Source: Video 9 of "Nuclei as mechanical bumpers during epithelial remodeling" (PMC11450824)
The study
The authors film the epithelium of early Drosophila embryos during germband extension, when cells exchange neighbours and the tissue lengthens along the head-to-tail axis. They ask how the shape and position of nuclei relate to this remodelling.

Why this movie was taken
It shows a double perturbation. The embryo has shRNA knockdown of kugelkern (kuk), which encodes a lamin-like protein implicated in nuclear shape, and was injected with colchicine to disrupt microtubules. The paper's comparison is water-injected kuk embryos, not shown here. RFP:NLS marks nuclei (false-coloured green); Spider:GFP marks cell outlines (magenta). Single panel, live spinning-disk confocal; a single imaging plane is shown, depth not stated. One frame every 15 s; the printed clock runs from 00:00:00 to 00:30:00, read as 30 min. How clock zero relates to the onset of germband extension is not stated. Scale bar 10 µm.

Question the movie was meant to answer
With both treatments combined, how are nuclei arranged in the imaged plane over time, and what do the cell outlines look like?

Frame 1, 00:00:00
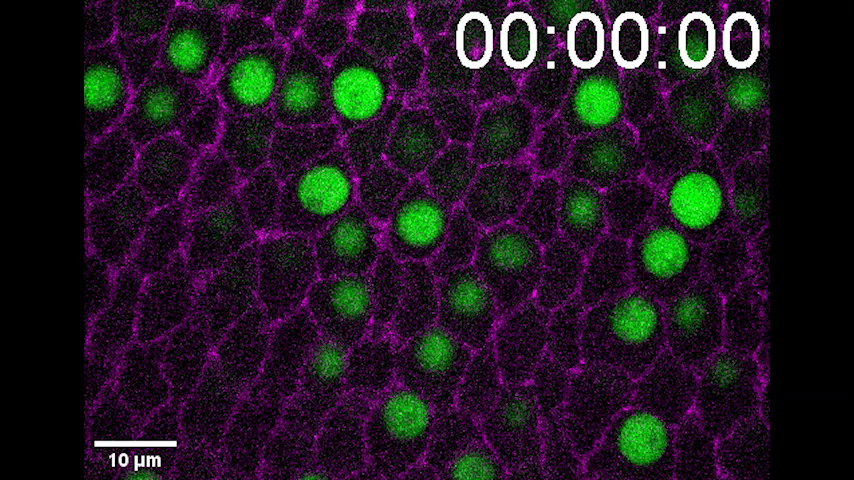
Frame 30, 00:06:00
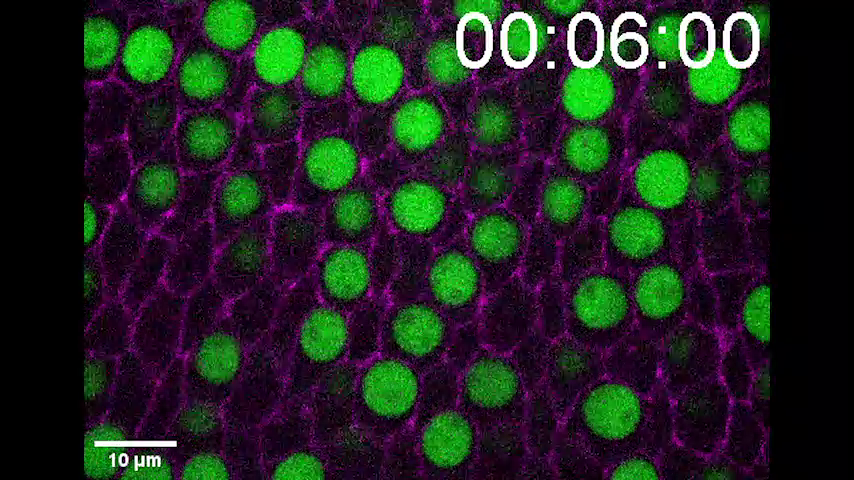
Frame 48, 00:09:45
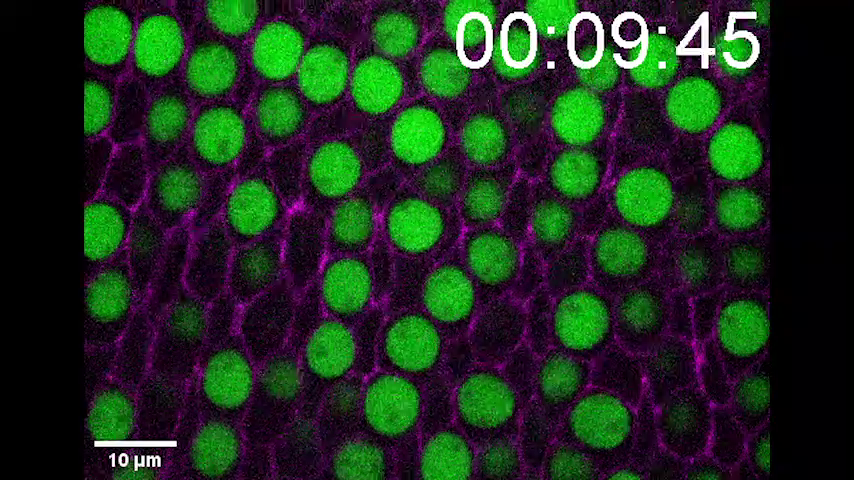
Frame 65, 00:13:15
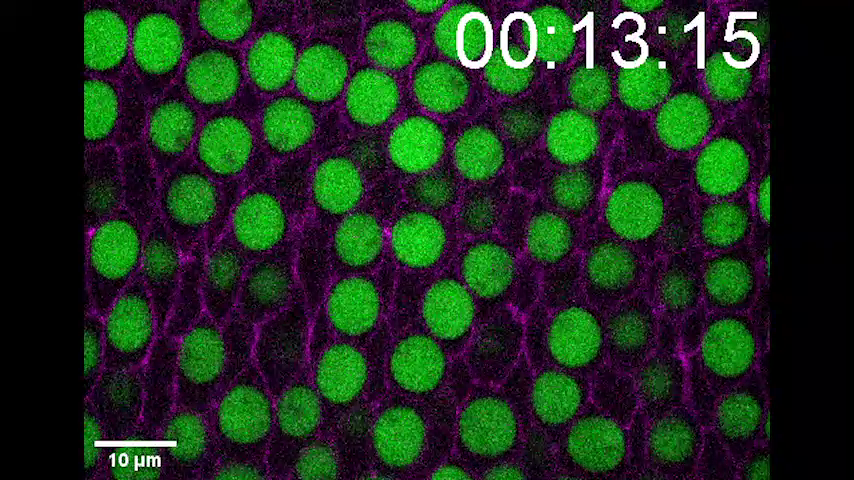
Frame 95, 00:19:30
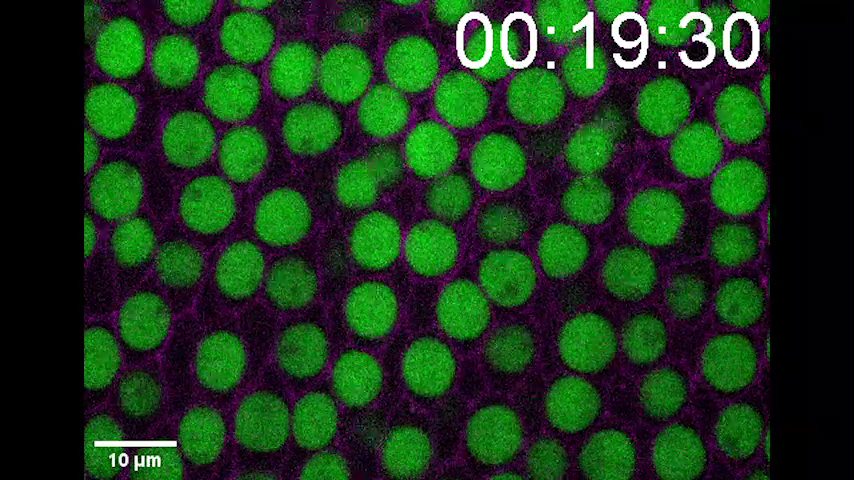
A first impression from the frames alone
One nucleus enters and leaves the plane twice, about 10 min apart, and its late swing opposes its neighbour. Seen: this nucleus is dim at 00:00, broad near 09:00-10:00, small at about 12:45-15:15, broad again at 17:45-20:30, and nearly gone at 28:15-30:00. Its neighbour in the file shrinks and blurs at about 17:45-23:00 while this one is broad or just fading, then recovers as this one vanishes. A third member overlaps the neighbour and fades by 23:00. The notes describe pieces, not this double cycle. Inference: the first dip may belong to the regional dip, but the last loss diverges from other returned nuclei nearby that stay in plane. Stacked nuclei may be trading depth. Two cycles in one nucleus do not establish oscillation. Established: medial actomyosin pulses in this tissue are usually faster, around minutes, so they are not an obvious match.

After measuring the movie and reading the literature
A nucleus bobs twice through the focal plane
In a fly embryo whose nuclei can neither deform nor spread out in depth, one nucleus (with one nearby companion, 2 of 53 tracked) came into focus, partly faded, returned and faded again, but it moved mostly with its neighbour rather than opposite it, and such wobbling is already described in the paper.

What cannot be tested comes first: the film is one plane, so whether T moves up or down, and what pushes it, is inferred. The test for treatment specificity came out against it: a strict double cycle appears in 2 of 53 tracked nuclei here, 9 of 64 with kuk knockdown alone and 1 of 146 with colchicine alone, one embryo each.

The embryo lacks two ways of relieving nuclear crowding: its nuclei resist deformation and cannot disperse stably in depth. As the movie runs, the mean nuclear section in the plane rises from about 14 to 31 µm². Within this filling layer nucleus T grows to 27 µm² at 8.5 min, drops to 15 at 13, returns to 26 at 19 and shrinks to 6.5 by 30 min, at every threshold tried and after removing duplicate frames and correcting bleaching. The first dip is partial, so 'leaves twice' overstates it. It is local: T lost 11 µm² while the median nucleus gained 5, although N, 5 and 31 fell slightly too.

The claimed opposition to neighbour N mostly fails. Over 20-25 min both shrink, with correlation about 0.9, and their 3-min changes stay positively correlated after tilt correction (+0.38). N does shrink gradually while T is broad at the strictest threshold, and after 25 min the two diverge, but comparable late opposition is found in 2 of 14 adjacent and 24 of 265 distant pairs. The reader's own proposed test gives adjacent pairs a mean of -0.138, p=0.073, with the very closest pairs leaning further (-0.180); injected antiphase shows strong trading would have been seen and weak trading would not.

Nucleus 31, the only other strict case, has nearly the same timing as T and also falls at 19.5-25 min, so a local patch movement is a live rival; nucleus 16, closer to T, argues against it.

Video 10 shows by eye a nucleus making two visits and vanishing, and the paper already reports wobbles and tug-of-war (Fig. 8C) and sinking cells (Figs. 9, S4). Related cycling with passive displacement is known in mouse retina, and lack of neighbour speed coupling in zebrafish retina.

Verdict: a real double rise and fall in one nucleus; antiphase not supported; the phenomenon is in the source paper. The authors' z-stacks could settle direction and cause.

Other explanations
1. T and N trade depth (first reader). For: divergence at 25-30 min and N's gradual early shrinkage at the strict threshold. Against: joint loss at 19.5-25 min and positive correlation overall. Population test: 39 adjacent pairs, mean tilt-corrected r -0.138, permutation null -0.028±0.076, p=0.073; 12 of 39 have r <= -0.35; kuk panel -0.054, p=0.25. The 16 pairs closest than 7 µm average -0.180±0.083, which leans toward trading. Injected ±4 µm² antiphase lowers the mean to -0.294, so strong general trading is excluded, weak trading is not. About 8% for T-N.
2. T trades with nucleus 16: 9-13 min T -11.3, 16 +9.1; but 16 rises almost steadily through both of T's peaks and was picked after looking. About 10%.
3. Local tilt or patch-wide movement. For: T and nucleus 31, the only two strict cases, share peak and trough times within about 1.3 min, and T, N and 31 all fall at 19.5-25 min (-16.4, -10.1, -10.3). Against: nuclei 16, 5 and 20, in the same area, do not fall then, and 16, 26 and 20 rise in the first dip. About 25%.
4. The last loss is an extrusion-like event (Fig. 9, about 30% of cells). Outline too faint to test. About 15% for that loss only.
5. Bleaching, splicing or threshold: not supported. Global focus drift alone: not supported, since the median moved the other way in the first dip.

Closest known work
Nearest: PMC11450824 (source, opened): same tissue and treatment, wobbles and tug-of-war reported; left as new is only one nucleus's trace and its 11 min peak interval. PMC8356022 (opened at passages): mouse photoreceptor nuclei repeat apical-basal cycles, basal drift attributed to passive displacement by neighbours; hours, dynein-driven, about 3% with more than one full cycle. PMC7538155 (opened at passages): crowded zebrafish retinal nuclei show no speed correlation with neighbours, in 3D tracks. PMC2791877 (search opening only): stochastic actomyosin-driven nuclear motion in the retina.

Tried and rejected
Template match of Video 10 to this field: best 0.77, flipped only, inconclusive. Automated traces of the Video 10 pair failed by text masking and identity swaps, so it is judged by eye. First segmentation merged N with unmarked nuclei (up to 98 µm²), replaced. The loose two-peak counts (6 of 53; 12 of 64) were inflated and are replaced by the strict ones; the latter include shallow or unequal second peaks in the kuk panel. One script stopped on an array-size error after its main output, rerun in a check. Membrane outlines around T too faint to test extrusion.

